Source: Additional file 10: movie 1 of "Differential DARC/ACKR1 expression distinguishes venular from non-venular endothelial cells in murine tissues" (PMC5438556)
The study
The authors made a rat monoclonal antibody against mouse DARC (ACKR1), an atypical chemokine receptor found on red blood cells and endothelial cells, and use it to map the receptor in the small blood vessels of mouse tissues.

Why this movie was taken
It tests the antibody in living tissue. Ear skin of an anaesthetised mouse is filmed by epifluorescence intravital microscopy with stroboscopic flash illumination and a 20x water-immersion objective. The mouse is an irradiated C57BL/6 host given DARC-/- bone marrow, so its red cells do not capture the antibody. Bone marrow neutrophils labelled with calcein were injected through the carotid artery. The related figure shows a control period, then injected Alexa Fluor 488 anti-DARC antibody, then FITC-dextran (2 MDa), which fills the lumen of all microvessels. The frames are greyscale, so the three dyes are not separated by colour. Labels and a clock are printed; the clock may restart with each section (unsure). No scale bar is seen in the frames available.

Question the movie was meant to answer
Which microvessels does the antibody label, and how do the neutrophils behave in labelled and unlabelled vessels?

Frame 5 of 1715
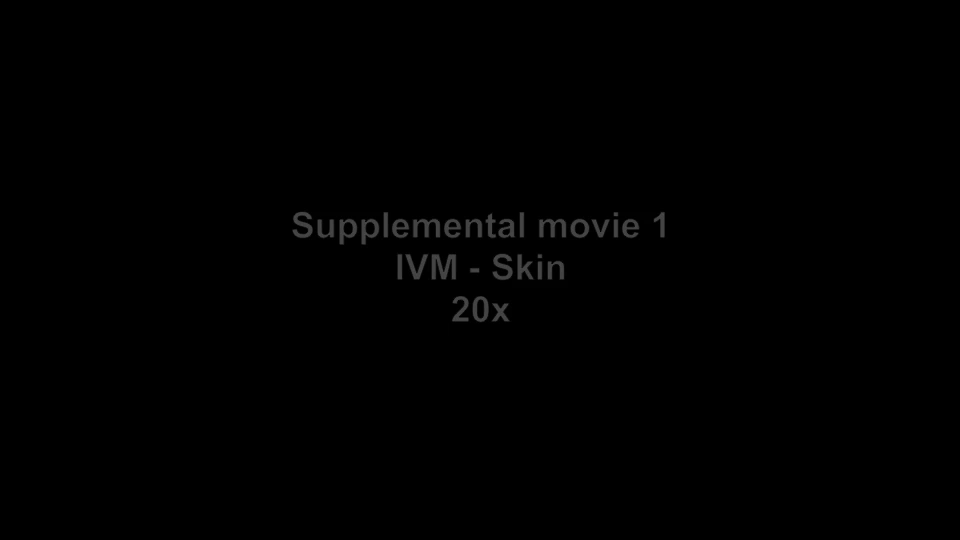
The system is the microcirculation of mouse ear skin: arterioles feed capillaries, which drain into postcapillary venules and then larger venules. In skin and many other tissues, venules are the main site where neutrophils leave the bloodstream. Their endothelium can display selectins, on which neutrophils tether and roll, and chemokines, which activate integrins so that the cells stop. DARC binds many inflammatory chemokines without classical G-protein signalling; in other work, venular endothelium carries them across the cell and presents them on its luminal face. Earlier studies place DARC mainly in venules, so the antibody might mark the segments where neutrophils interact with the wall, while arterioles and capillaries stay unlabelled.

Red cells also carry DARC and would soak up injected antibody. Here DARC-/- marrow supplies the red cells, leaving the host's endothelium as the main accessible target. Calcein-loaded neutrophils will report adhesion and flow, and the 2 MDa dextran, too large to leak readily, will outline every perfused lumen, including vessels the antibody misses.

No tissue is visible yet: the frame is a title card naming skin intravital microscopy at 20x, so it cannot show blood flow, resting neutrophil rolling or any antibody binding.

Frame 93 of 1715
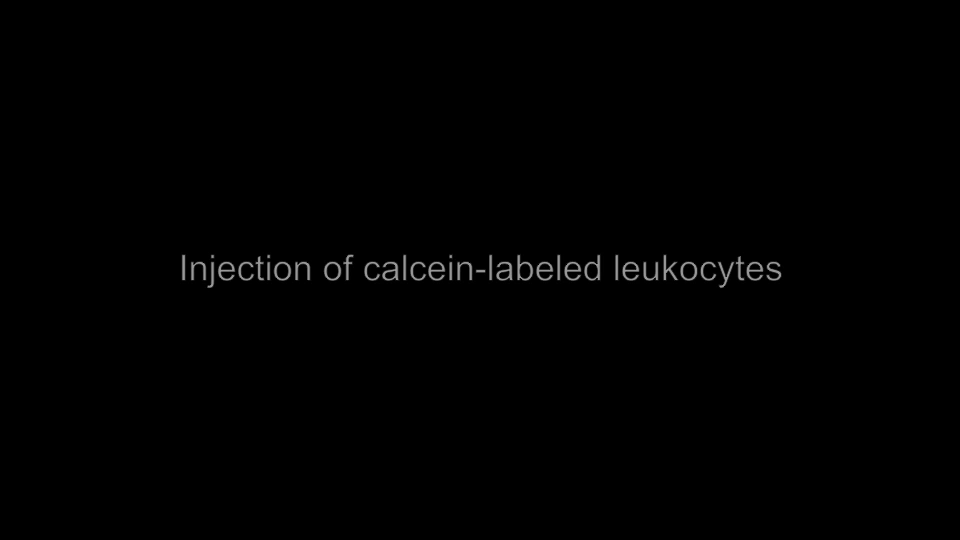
The experiment now turns to the neutrophils themselves: the caption announces the injection of calcein-labelled leukocytes, which the background identifies as bone marrow neutrophils. Live cells typically take up calcein as an ester, cleave it with their own esterases and trap the fluorescent product, so each cell should appear as a bright body in otherwise dark vessels. Cells delivered through the carotid should reach the ear from the arterial side, crossing arterioles and capillaries before entering venules.

Speed can then help separate the ways they interact with the vessels. Free-flowing cells should cross the field quickly, while selectin-tethered cells should roll far more slowly along venule walls. In other studies, uninflamed skin venules already support rolling through P-selectin. A pause in a capillary could instead be mechanical, because a neutrophil must deform to pass through.

Only text has appeared so far, so neither arrival nor rolling is shown yet.

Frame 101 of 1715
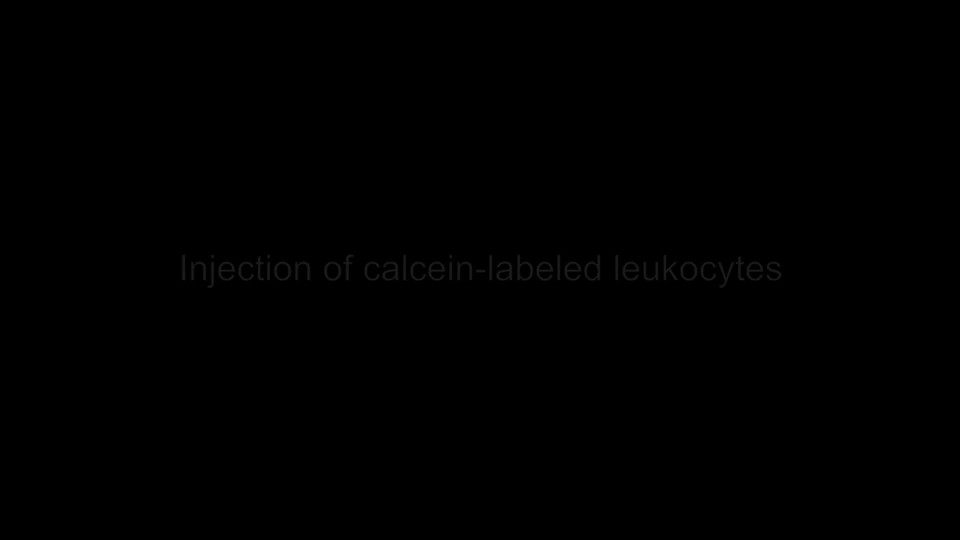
The neutrophils and ear vessels remain out of view: only the injection caption fades, so this interval shows nothing about their behaviour, and the loss of brightness is not calcein leaking or bleaching.

The coming control period matters because no antibody is yet on the endothelium. Any neutrophil that rolls or sticks then must be using adhesion molecules the venules already display, perhaps with some activation from anaesthesia, handling of the ear or isolation of the cells from marrow. That gives a baseline for judging whether antibody bound to DARC later alters the interactions or simply marks where they occur. It should also show how much the unlabelled tissue glows by itself, since calcein, Alexa Fluor 488 and FITC emit in overlapping bands and cannot be told apart here except by timing and by whether the signal sits in cells, vessel wall or lumen.

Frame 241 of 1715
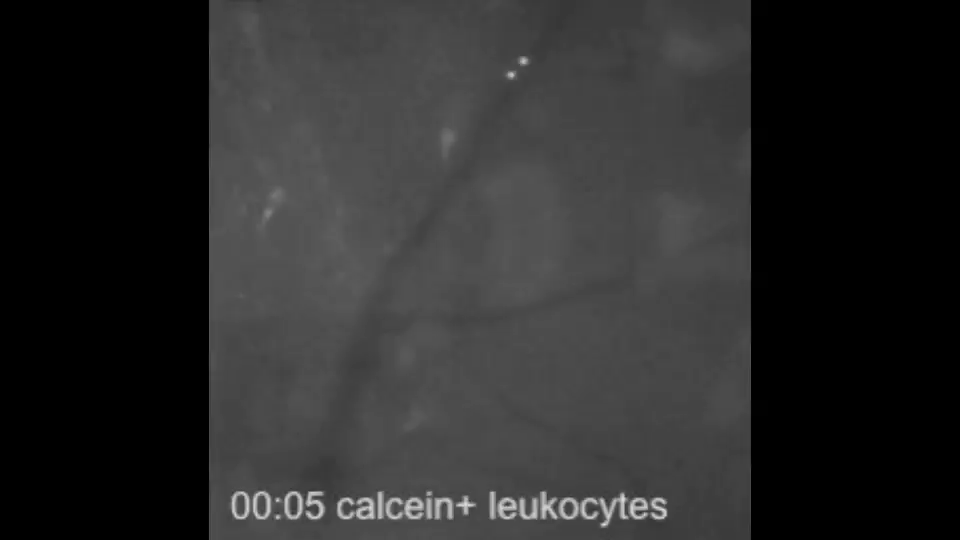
Neutrophils are already rolling in the ear venule before any antibody is given. Two calcein-bright cells creep along the main dark vessel by only about one cell diameter per second, far slower than free flow. Their spacing widens, then narrows, as expected if each cell's tethers form and break independently. Resting skin venules probably support this through P-selectin, as in other work, with perhaps some activation from handling.

The cells travel toward the vessel's wider end, where a side branch joins. Flow converging into a larger trunk identifies a venule; haemoglobin in its red cells probably absorbs light and makes it dark. A third neutrophil comes quickly down the venule, slows abruptly at the junction and holds almost still for about two seconds, then is gone between one view and the next, most likely released back into the stream, so its arrest was brief. A fourth flashes along the side branch toward the junction in about a tenth of a second, showing what untethered flow looks like.

The fixed patches of glow outside this vessel do not move and are probably tissue autofluorescence, though some could be lodged cells. The vessel wall itself carries no visible label, giving the baseline for DARC staining.

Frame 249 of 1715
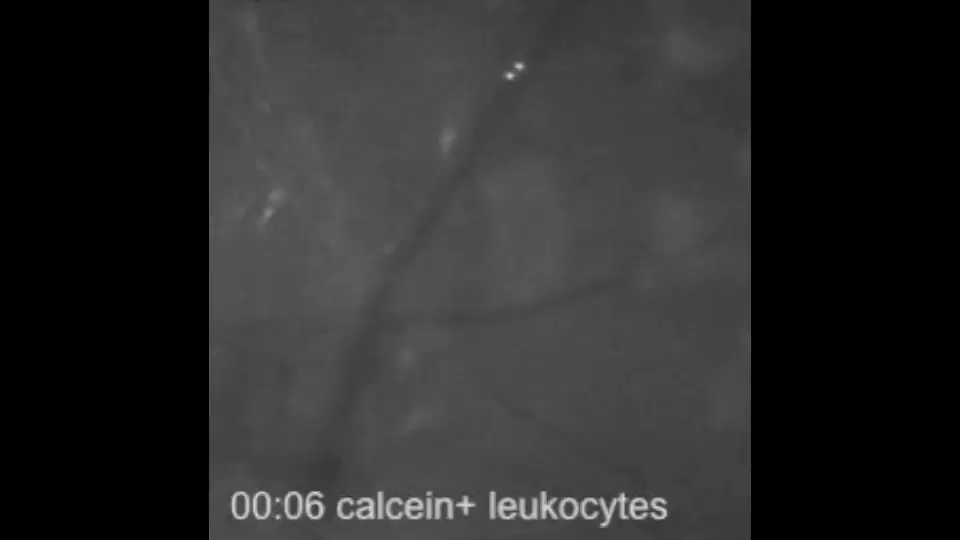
The rolling neutrophils now show how uneven selectin-supported rolling is: the leading cell all but stalls on the venule wall, while the one behind keeps rolling and closes the gap by most of a cell diameter. Both cells meet the same blood stream in almost the same stretch of vessel, so the difference probably lies in the bonds each has with the endothelium. A rolling cell stays in place while its rear tethers hold and moves on when they break faster than new ones form at the front. The average speed given earlier therefore hides pauses and steps.

The leading cell may instead be starting to arrest through chemokine-activated integrins, but the stall is too short to tell; only staying put for many seconds would support that. The leading cell could also alter the local flow that pushes its neighbour.

The vessel wall is still unlabelled, so this pause belongs to baseline behaviour and owes nothing to anti-DARC antibody.

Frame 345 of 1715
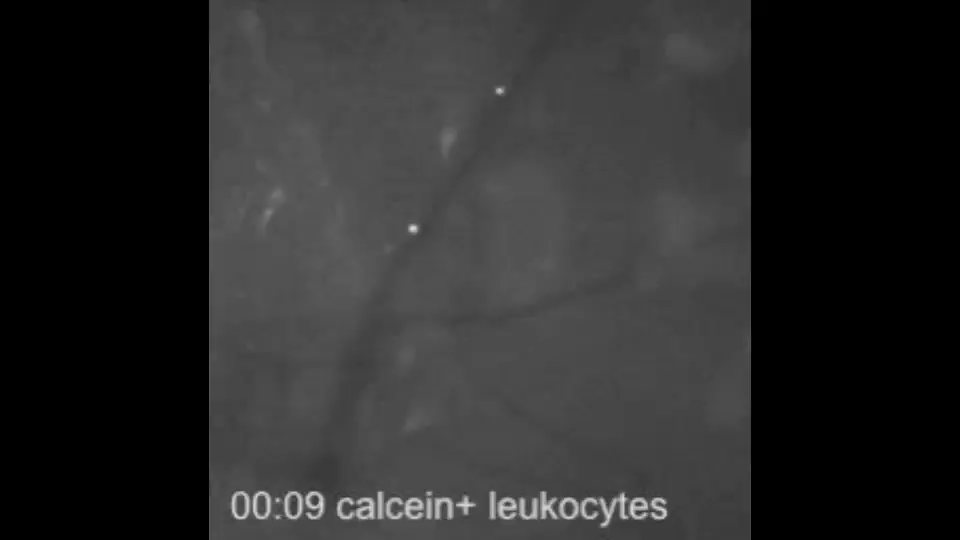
One neutrophil has lost most of its hold on the venule wall while its neighbour keeps rolling slowly. The pair draws together until the two cells overlap. After they separate, the cell in front speeds up from about a cell diameter per second to about thirty, then slows again in the last half second. The other creeps on at about its original pace. The faster cell still runs along one edge of the vessel, so it is probably skipping along the wall on a few short-lived selectin bonds, with the late slowing marking new tethers, rather than riding the central stream.

Contact with its neighbour may have helped break its tethers, or that stretch of endothelium may carry less P-selectin. Overlap hides whether the trailing cell overtook or the stalled one left. Either way both cells moved on, which argues against the integrin-mediated arrest raised earlier.

Meanwhile another neutrophil crosses the side branch toward the junction at more than a hundred diameters per second. It sets the scale of free flow here, makes the branch a tributary, and shows that even the fast member of the pair was probably still being slowed by the wall.

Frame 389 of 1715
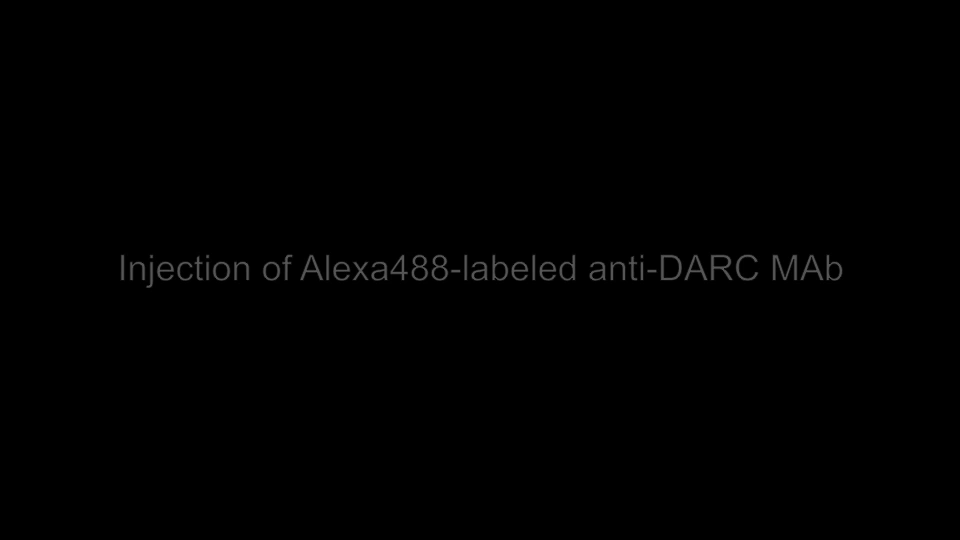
The venule wall has recaptured the neutrophil that broke loose. It now creeps downstream at roughly the same pace as its neighbour, a little over one cell diameter per second, and the gap between them barely changes. This supports the earlier idea that its late slowing marked new tethers. The fast stretch was probably a brief shortage of bonds, since the same cell can roll slowly again further along the wall. The leading cell still moves unevenly, almost pausing before a small step, and neither cell arrests. The selectins, probably P-selectin, therefore seem to be holding the cells without enough chemokine signal to lock their integrins.

The control period ends here, with the vessel wall unlabelled, and the caption announces anti-DARC antibody. Circulating antibody should reach the luminal face of the endothelium directly, so wall staining would mark exposed DARC. Because selectins rather than DARC are expected to carry rolling, it may well continue after labelling. No binding is visible yet.

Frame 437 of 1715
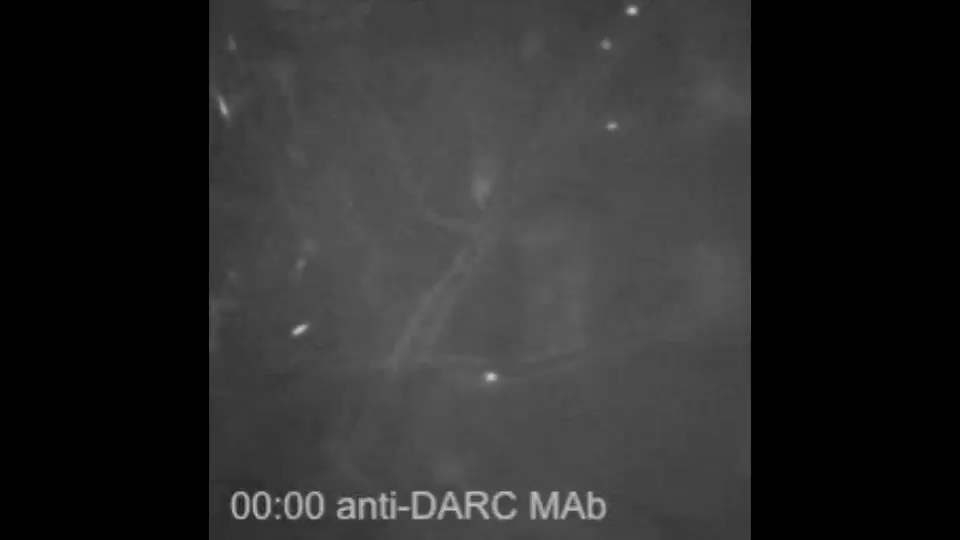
The venule endothelium now appears to carry anti-DARC antibody. The vessel wall, which had no visible label in the control period, shows as a pair of faint lines with a darker lumen between them, and parts of the joining branches are outlined too. Antibody bound to DARC on the endothelial surface would give this pattern, because a labelled tube looks brightest along its edges, whereas free antibody should light the whole lumen. Still, antibody in the cell-free plasma layer beside the wall could look similar while red cells darken the centre; bound label should persist and strengthen as plasma antibody clears. The clock reads 00:00, so binding is either very fast or began before this section was timed.

Calcein-bright neutrophils are still present, one of them at a thinner outlined branch, but a single view cannot show whether they roll or are stuck. Vessels that the antibody misses will need the dextran to reveal them.

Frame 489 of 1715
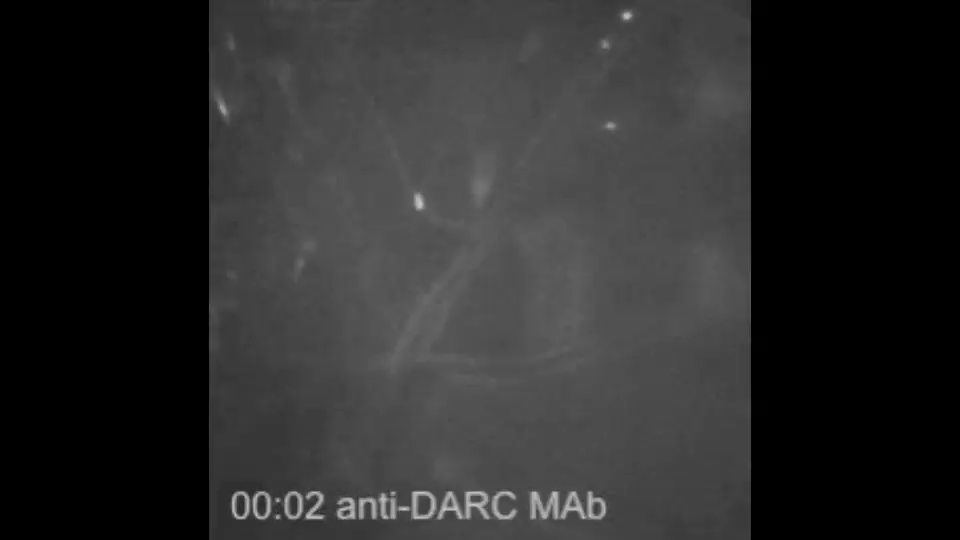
A neutrophil races through a vessel that carries no visible anti-DARC label and is stopped on the small branch that does. Stretched along its path, it first covers tens of cell diameters per second through tissue where no wall is outlined, probably in a capillary. It slows around a tight bend near the junction, doubles back, and within about a second of the section's start reaches the outlined branch. There it all but stops, then creeps toward the main venule by less than half its length in about a second. A capillary draining into a venule would explain this: a deformed cell already pressed against the endothelium can form selectin tethers once it meets adhesive venular wall. Slower flow at the bend or brief mechanical trapping remains possible.

The neutrophil on the lower outlined branch moves several diameters in a tenth of a second and is gone, so it was flowing rather than rolling; label on the wall does not guarantee capture. In the upper right vessel, now faintly outlined, one cell creeps while its neighbour barely moves.

The paired wall lines persist with a darker lumen, favouring antibody bound to endothelial DARC, though two seconds is too short for free antibody to clear. Slow interactions continue, so the antibody does not abolish them.

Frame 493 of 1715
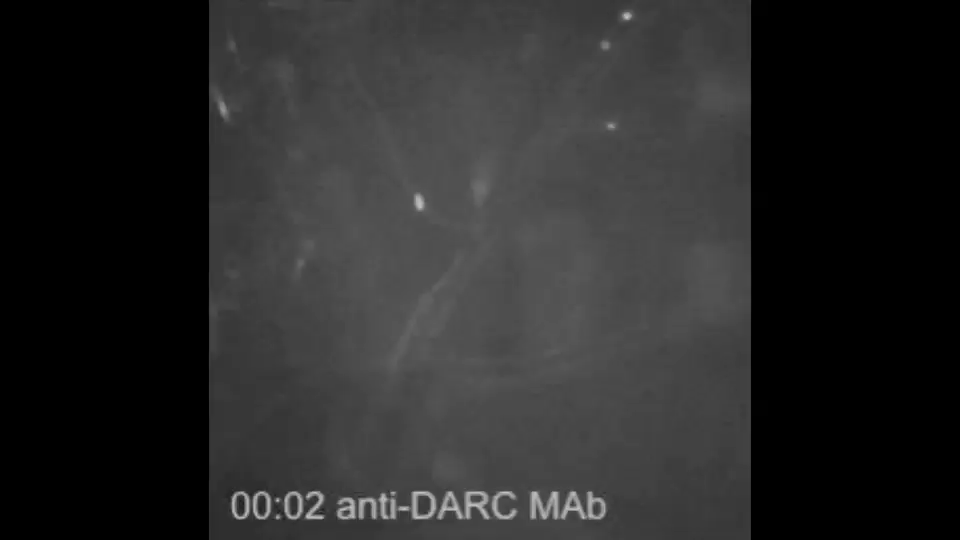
The neutrophil captured on the small branch stays on the wall, and the two neutrophils in the upstream vessel also hold their places. Only about a sixth of a second has passed, so a cell rolling at the earlier pace would barely move. This rules out free flow but cannot separate slow rolling from firm arrest.

The endothelium has probably not lost antibody, although the lower branch and one side of the venule look fainter while the opposite wall stays sharp. Antibody leaving DARC, or being taken into the cells, should take far longer, so a slight focus shift or video compression is the likelier cause.

A thin, faint line continues upstream along the branch where the neutrophil sits. The cell did not come down it: its route in had no visible outline and joined this branch from the side. If the line carries anti-DARC label, staining continues into a small tributary while the vessel feeding it from the side lacks it, but the dextran is needed to show where labelled endothelium gives way to unlabelled capillary.

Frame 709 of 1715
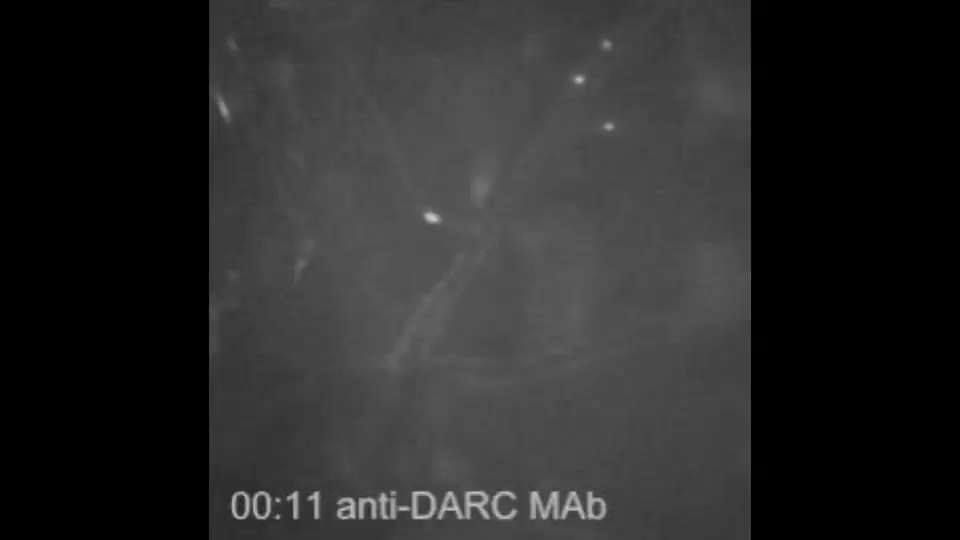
The neutrophils on antibody-exposed vessels now separate into rolling and held cells. In the upstream vessel the brighter cell creeps for several seconds, overlaps its dimmer neighbour, then passes it and speeds up to a few cell diameters per second toward the junction. It is probably still rolling on selectins, with its tethers thinning out after contact. The dimmer cell has stayed put since the section began, about 11 seconds, and another on a faint side branch has barely moved. That favours integrin-mediated arrest over a rolling pause, though tight lodging remains possible where the vessel is narrow.

The small-branch neutrophil advances only about one cell length, mostly in a single step as it turns with the bend. It stays elongated along the vessel, so squeezing in a narrow lumen is possible, but it had run quickly through its unlabelled feeding vessel in the same stretched form, so adhesion to the branch wall probably adds to the delay.

Two other neutrophils cross the lower labelled tributary near 9 s at a hundred or more diameters per second without slowing, so most contact with labelled wall is not enough to capture a cell.

Both wall lines of the venule and lower branch remain visible, supporting antibody held on endothelial DARC and a focus change behind the earlier dimming. Slow rolling continues, but no antibody effect on arrest can be judged from so few cells.

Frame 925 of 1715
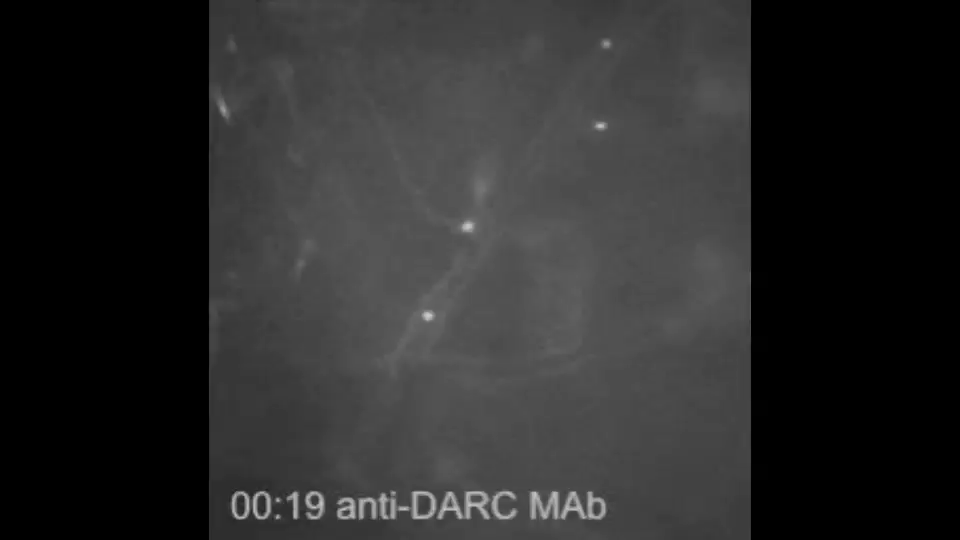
The selectin tethers let the rolling neutrophil travel the whole labelled vessel in uneven stages. It creeps down the upstream vessel at roughly one cell diameter per second, nearly pausing partway, then quickens near the junction. At about 18 s it breaks loose, passes the junction and runs down the venule at up to about fifty diameters per second. After some seventeen diameters in half a second it stops within about a tenth of a second and holds. The converging flow probably broke its tethers, and the labelled venule wall caught it again.

The small-branch neutrophil holds briefly, then advances toward the venule in small steps, mostly below one diameter per second, changing from elongated to round. It recovers its shape as the branch widens yet still does not flow away, which suggests that adhesion as well as squeezing delays it. The thin line behind it hints that anti-DARC label extends upstream.

The dimmer upstream cell has now held for about 19 seconds, strengthening the case for integrin-mediated arrest. The side-branch cell shifts about one diameter, then stops, so it was not perfectly fixed. Wall label persists without clear strengthening.

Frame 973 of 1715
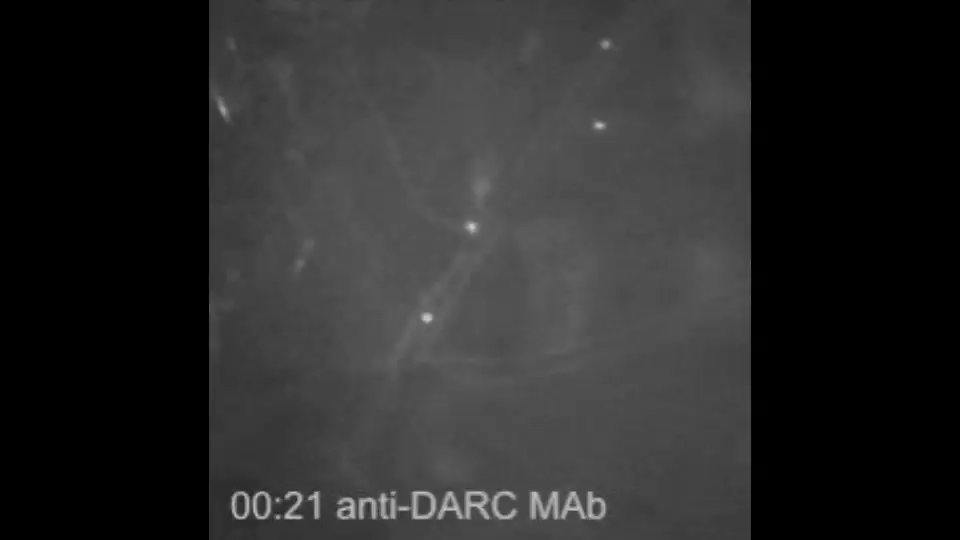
The venule endothelium keeps its grip on the neutrophil it recaptured: over about two seconds the cell drifts only a fraction of its own diameter. The cell is round and the wall lines are set wider apart than it is, so it cannot be wedged; adhesive bonds must be resisting the flow. A long-lived cluster of selectin bonds, or integrins beginning to lock, would both explain this, and two seconds is too short to choose. The same labelled vessel has therefore both released and recaptured one cell.

The small-branch neutrophil edges about half a diameter into the venule mouth, slower than its last advance. Since it has already rounded up, adhesion now explains its delay better than squeezing. The two cells held upstream barely shift, one of them for about 21 seconds, which further supports firm arrest.

The anti-DARC wall lines persist around a darker lumen without steady brightening, so there is no visible further antibody build-up.

